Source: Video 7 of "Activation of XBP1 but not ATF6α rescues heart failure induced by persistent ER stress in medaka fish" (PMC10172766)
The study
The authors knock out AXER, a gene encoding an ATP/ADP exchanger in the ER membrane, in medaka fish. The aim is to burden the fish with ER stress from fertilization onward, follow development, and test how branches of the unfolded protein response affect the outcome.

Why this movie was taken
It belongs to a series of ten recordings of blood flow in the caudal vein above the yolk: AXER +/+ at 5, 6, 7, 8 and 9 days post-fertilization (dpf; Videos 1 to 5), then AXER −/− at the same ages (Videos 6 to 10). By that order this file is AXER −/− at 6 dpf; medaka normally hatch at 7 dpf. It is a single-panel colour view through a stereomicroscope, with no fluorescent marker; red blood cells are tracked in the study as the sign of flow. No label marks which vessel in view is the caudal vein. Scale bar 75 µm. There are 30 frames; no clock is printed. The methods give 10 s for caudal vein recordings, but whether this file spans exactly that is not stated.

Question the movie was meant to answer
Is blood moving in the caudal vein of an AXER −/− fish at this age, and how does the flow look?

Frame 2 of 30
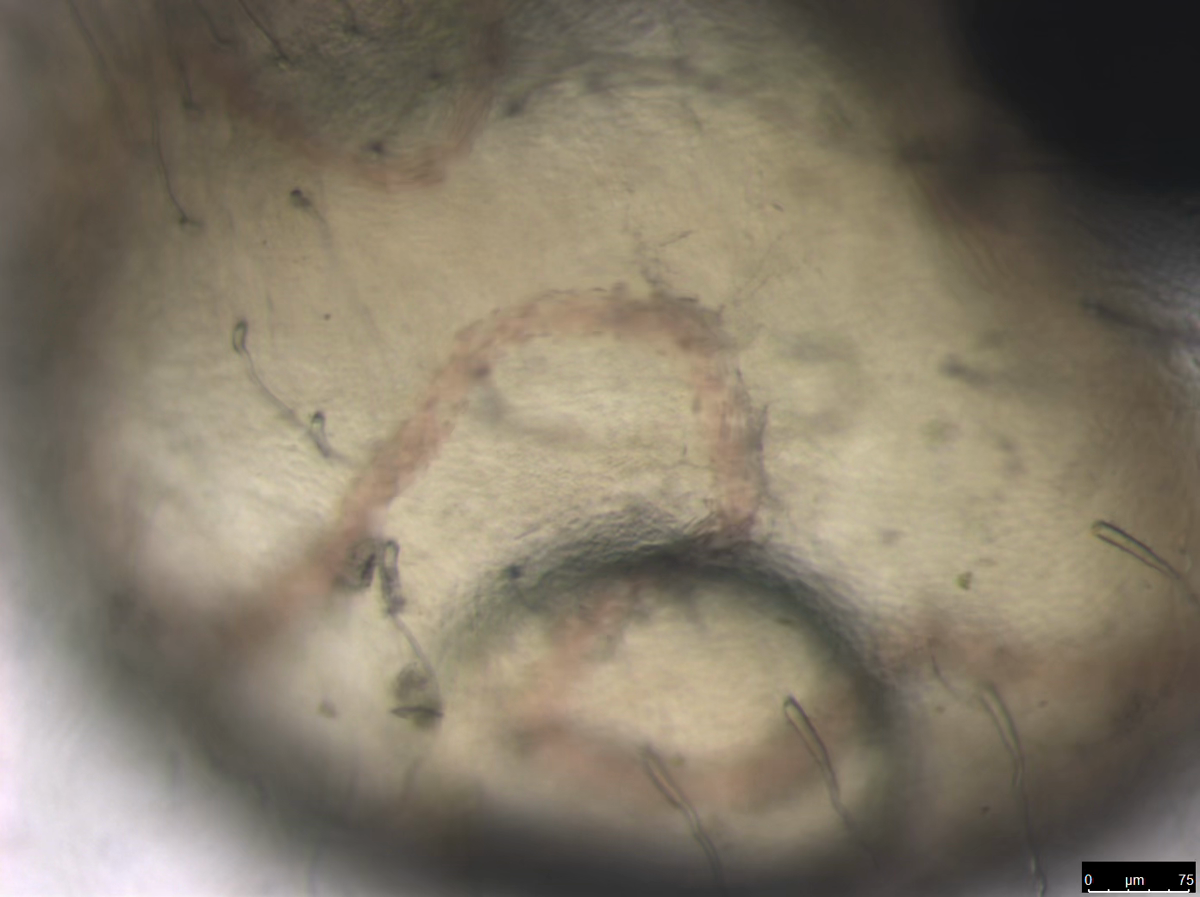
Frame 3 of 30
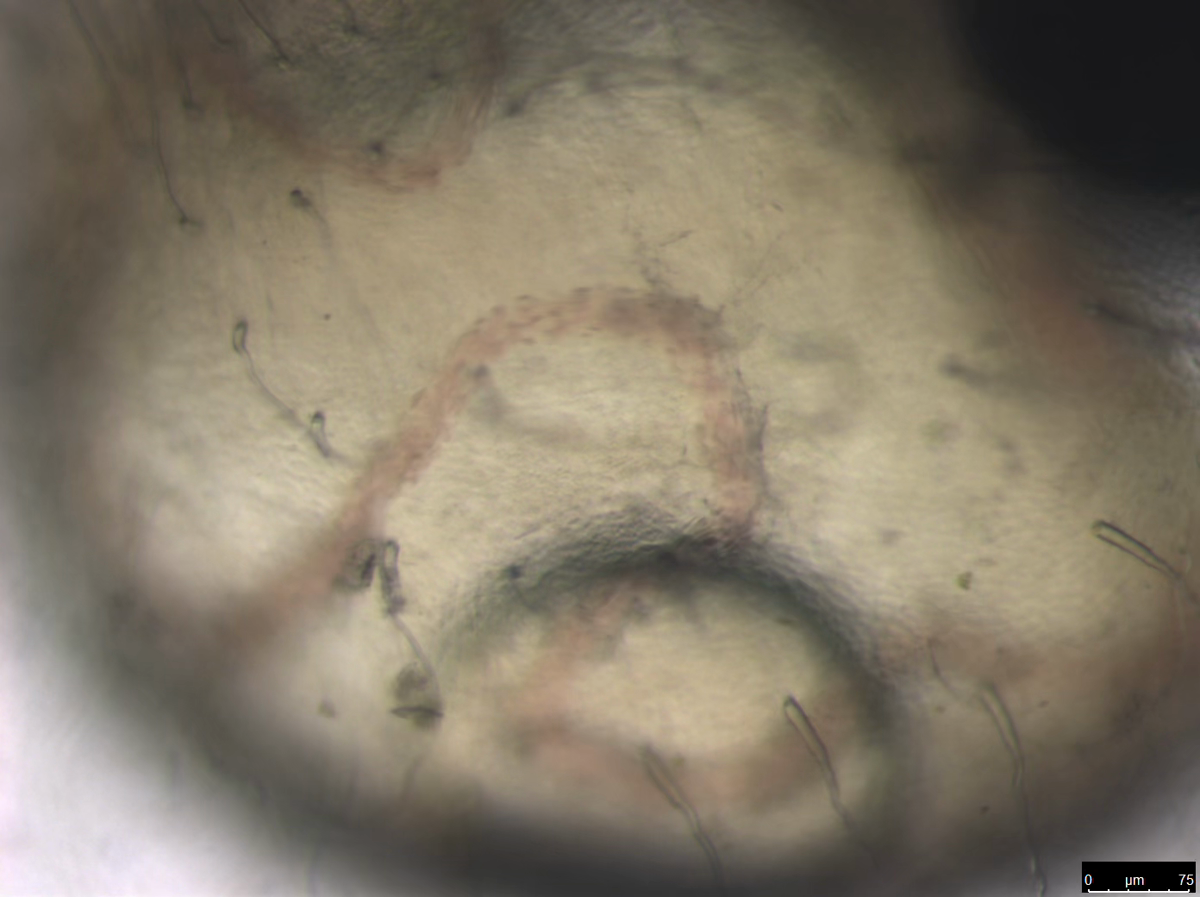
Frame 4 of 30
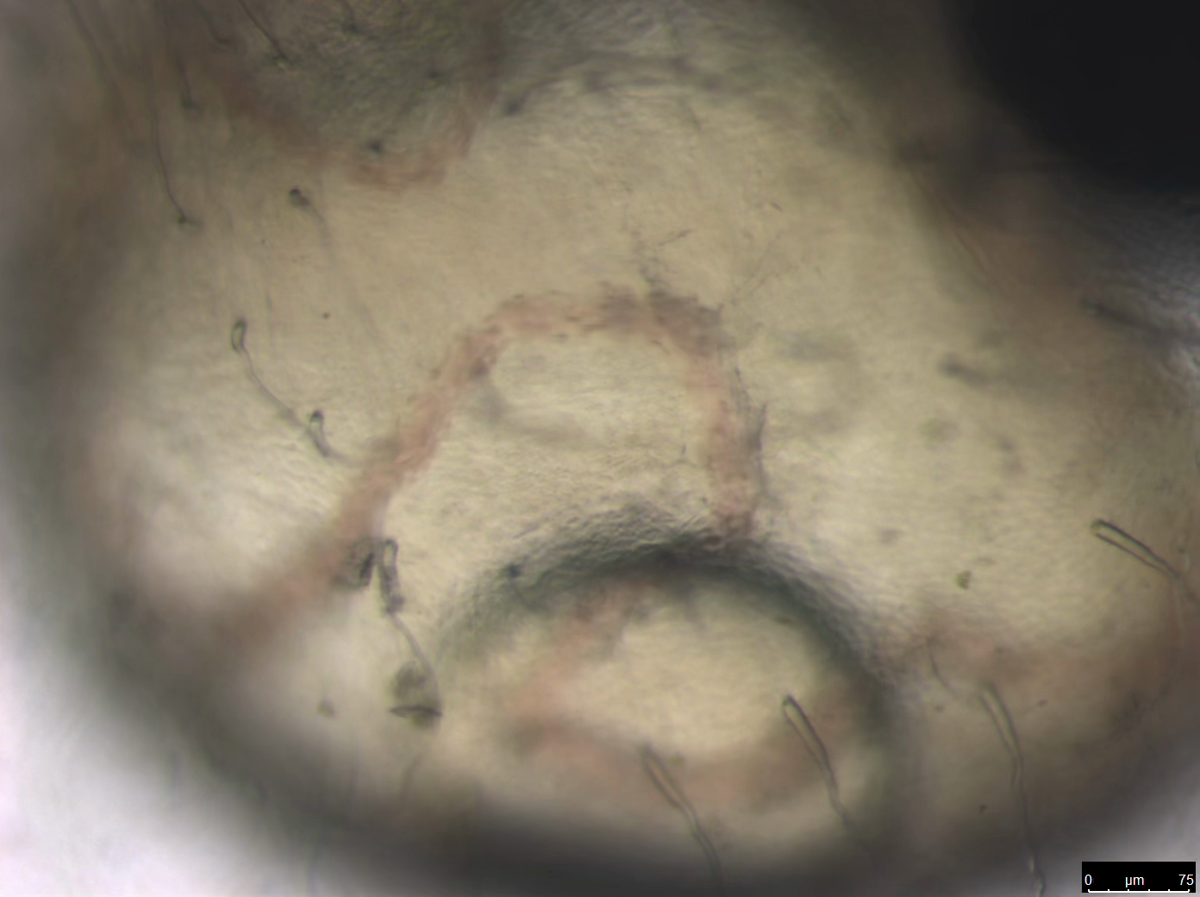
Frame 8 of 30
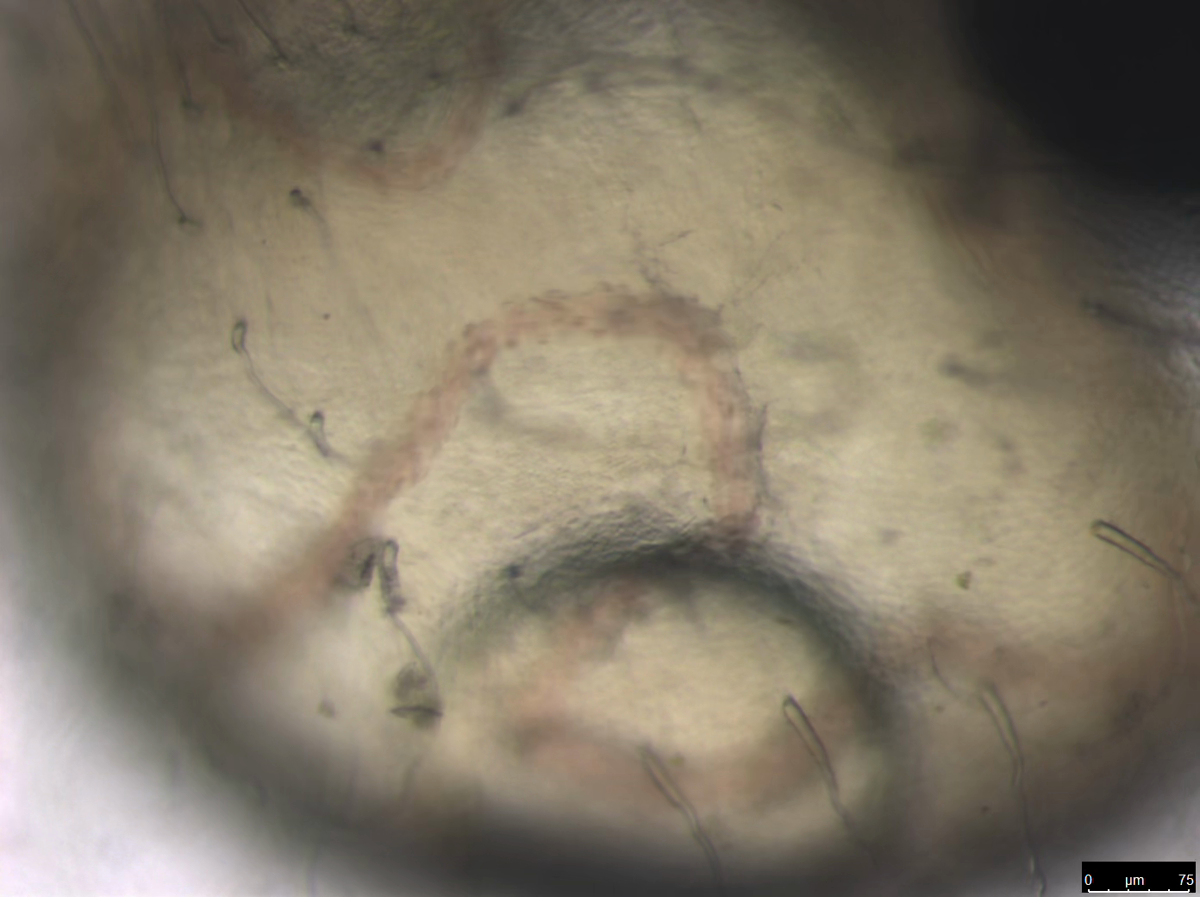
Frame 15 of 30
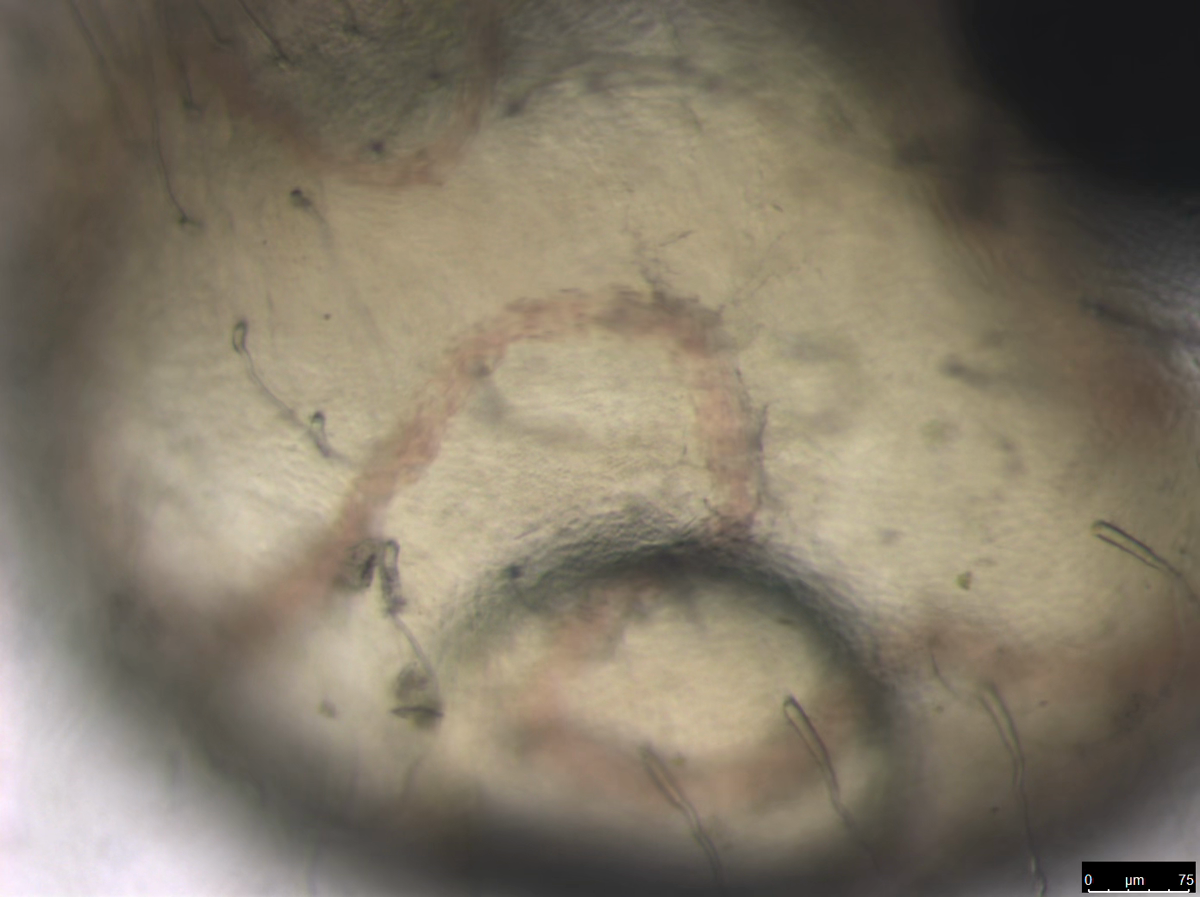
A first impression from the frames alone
Sorting frames by beat phase reconstructs one chamber cycle, and its direction may reveal whether the mutant heart is slow. Seen: the farther part reddens at frames 2, 5, 15, 18, 21 and 24. The nearer part reddens at 3, 6, 9, 13, 16, 19, 22, 25 and 28, and frame 12 catches both filled. Inference: with the notes' cycle of about 3.16 frames, successive cycles sample slightly different phases. Sorted by phase, the frames form one smooth sequence. The farther part reddens from its outer edge (30, 27, 24, 21, 18), is strong at 15, overlaps with the nearer part at 12, hands over to it (9, 6, 3, 19, 16, 13), and the nearer part then fades (29, 26, 23, 20). The farther-to-nearer switch occupies only a small part of the cycle. If the farther part is the atrium and the nearer part the ventricle, this order is physiological as it stands. The apparent rate would then be about 57 per minute if the file spans 10 s, unless a whole extra beat falls in each frame interval. If the nearer part is the atrium, the sequence is time-reversed and the rate is about 123 per minute. Established: blood passes from atrium to ventricle. Chamber identity alone could therefore separate a slow heart from a near-normal one, while the vein still looks well perfused.

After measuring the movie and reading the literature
Sorted frames suggest a normal atrium-to-ventricle beat order
Re-ordering the 30 frames of one low-frame-rate movie by beat phase recovers a single smooth heart cycle in one mutant medaka embryo, probably with blood passing normally from atrium to ventricle, and wild-type fish read the same way give no sign that the mutant heart is slow.

Two tests this claim needs cannot be run here: original frame times, and a chamber marker. Direction and rate are therefore inferred.

What is seen. At the right edge of this 6-dpf AXER -/- movie, beside a dark structure that is probably an eye, a patch of haemoglobin colour pulses while the yolk background stays flat. The beat takes 3.15 frames and is very regular: leaving out random frames moves the frequency only between 0.317 and 0.318 cycles per frame. The period is not a whole number of frames, so successive beats are sampled at different phases. Sorting by phase gives a far smoother sequence than any of 5,000 random orders. The observation holds, in one fish; the heart is hidden or cut off in the six other movies.

The sorted sequence shows one bolus rather than two blinking spots. It gathers at lower right, moves about 210 um up and left, dwells in a compact compartment about 80 um from the dark edge, and fades. The end it leaves pales as it moves on.

What is inferred. Smoothness is the same in either direction, so anatomy must decide. The paper's labelled images put the ventricle under the eyes with a stretched atrium leading away in mutants. The compact compartment is near the published ventricle size, and red cells travel toward the lower-right end in four of four vessel segments. Forward order, atrium to ventricle, is likely (about 83%).

What fails. The idea that chamber identity could reveal a slow mutant heart does not survive the controls. Three of three wild-type movies pulse at 0.25-0.26 cycles per frame. If 57 per minute were real for the mutant, wild types would be at 45-47, lower than medaka at 15 C. Read forward, this mutant is 27% faster than the one age-matched wild type, agreeing in direction with Figs 5B and S4C; one fish each proves nothing about genotype.

Against my reading: the reversed order fits the stated 10 s better (123 mutant, 135 wild type), and forward order needs 5-7 frames per second, with no single value fitting all movies. Reversal, however, conflicts with the anatomy and with the reported genotype difference.

The paper already reports chamber identity, alternating filling and beat rate from dedicated recordings. Image-derived phase sorting is an established kind of method. What is left is a caution about timing. Filming one fish at 30 or more frames per second with time stamps would settle direction and rate together.

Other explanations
1. Reversed order (near = atrium, or wave running backward; 123/min at 3 frames/s): about 15%. For: keeps the stated 10 s; wild types would read 133-135/min, closer to 116/min at 26 C and to the 50 peaks in 25 s of Fig 7C than forward order does. Against: places the ventricle at the vein end, contrary to Figs 3-5; makes this mutant slower than wild type (123 vs 135), contrary to Figs 5B and S4C; matching Fig 5B would need 2.0-2.6 frames/s. A variant with normal anatomy but retrograde flow (about 2% of the 15) is disfavoured by steady one-way vein flow.

2. Veins or illumination rather than heart: under 2%. Against: flat background, no such periodicity in the yolk veins, localised pulse in both genotypes.

Within forward order, two rate readings:
3. A genuinely slow mutant heart at 57/min: about 3%. For: 3 frames/s as assumed. Against: 3 of 3 wild types would be slower still, and below 67-71/min at 15 C.
4. One extra beat per frame, 237/min at 3 frames/s: about 2%. Against: well above every rate in the paper and 163/min at 28 C.

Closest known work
Nearest: PMC10172766 (source, opened): same line and age, chamber identity, red-cell alternation between chambers, beat rate. Differs in using dedicated heart recordings and no phase sorting of Video 7. What is left as new is only the re-use of a vein movie to recover a cycle and the caution about its timing.
PMC3936829 (opened, passages): medaka st.34 hearts at 30 or 300 frames/s, atrial intensity traces; 116/min at 26 C, 67-71 at 15 C. Differs: wild strains, adequate sampling.
PMC7005164 (opened, passages): label-free medaka heart rate at 13 frames/s; 163/min at 28 C. Differs: adequate sampling, no chamber order seen in passages read.
PMC2664803 (opened, passages): zebrafish heart rate from the power spectrum of caudal flow video. Differs: no chamber sequence seen.
PMC4263077, PMC6858381 (openings only, not opened): optical gating of beating zebrafish hearts by image analysis; same principle, other purpose.

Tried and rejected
Illumination flicker or noise: background ROI flat. Chance smoothness: 0 of 5,000 random orders near the sorted path. Beat signal in the V7 yolk veins: none found. Chamber order in V2 and V6: one compartment visible, no usable sequence. Red-cell displacement in V2 and V6: correlation peak about 0.1 and scattered per-frame peaks, so their flow cannot be timed. Calibrating frame rate from Fig 5B: forward 5.1-7.3, reverse 2.0-2.6 frames/s; both scatter similarly, so rate does not choose direction. V8: no dominant beat peak.

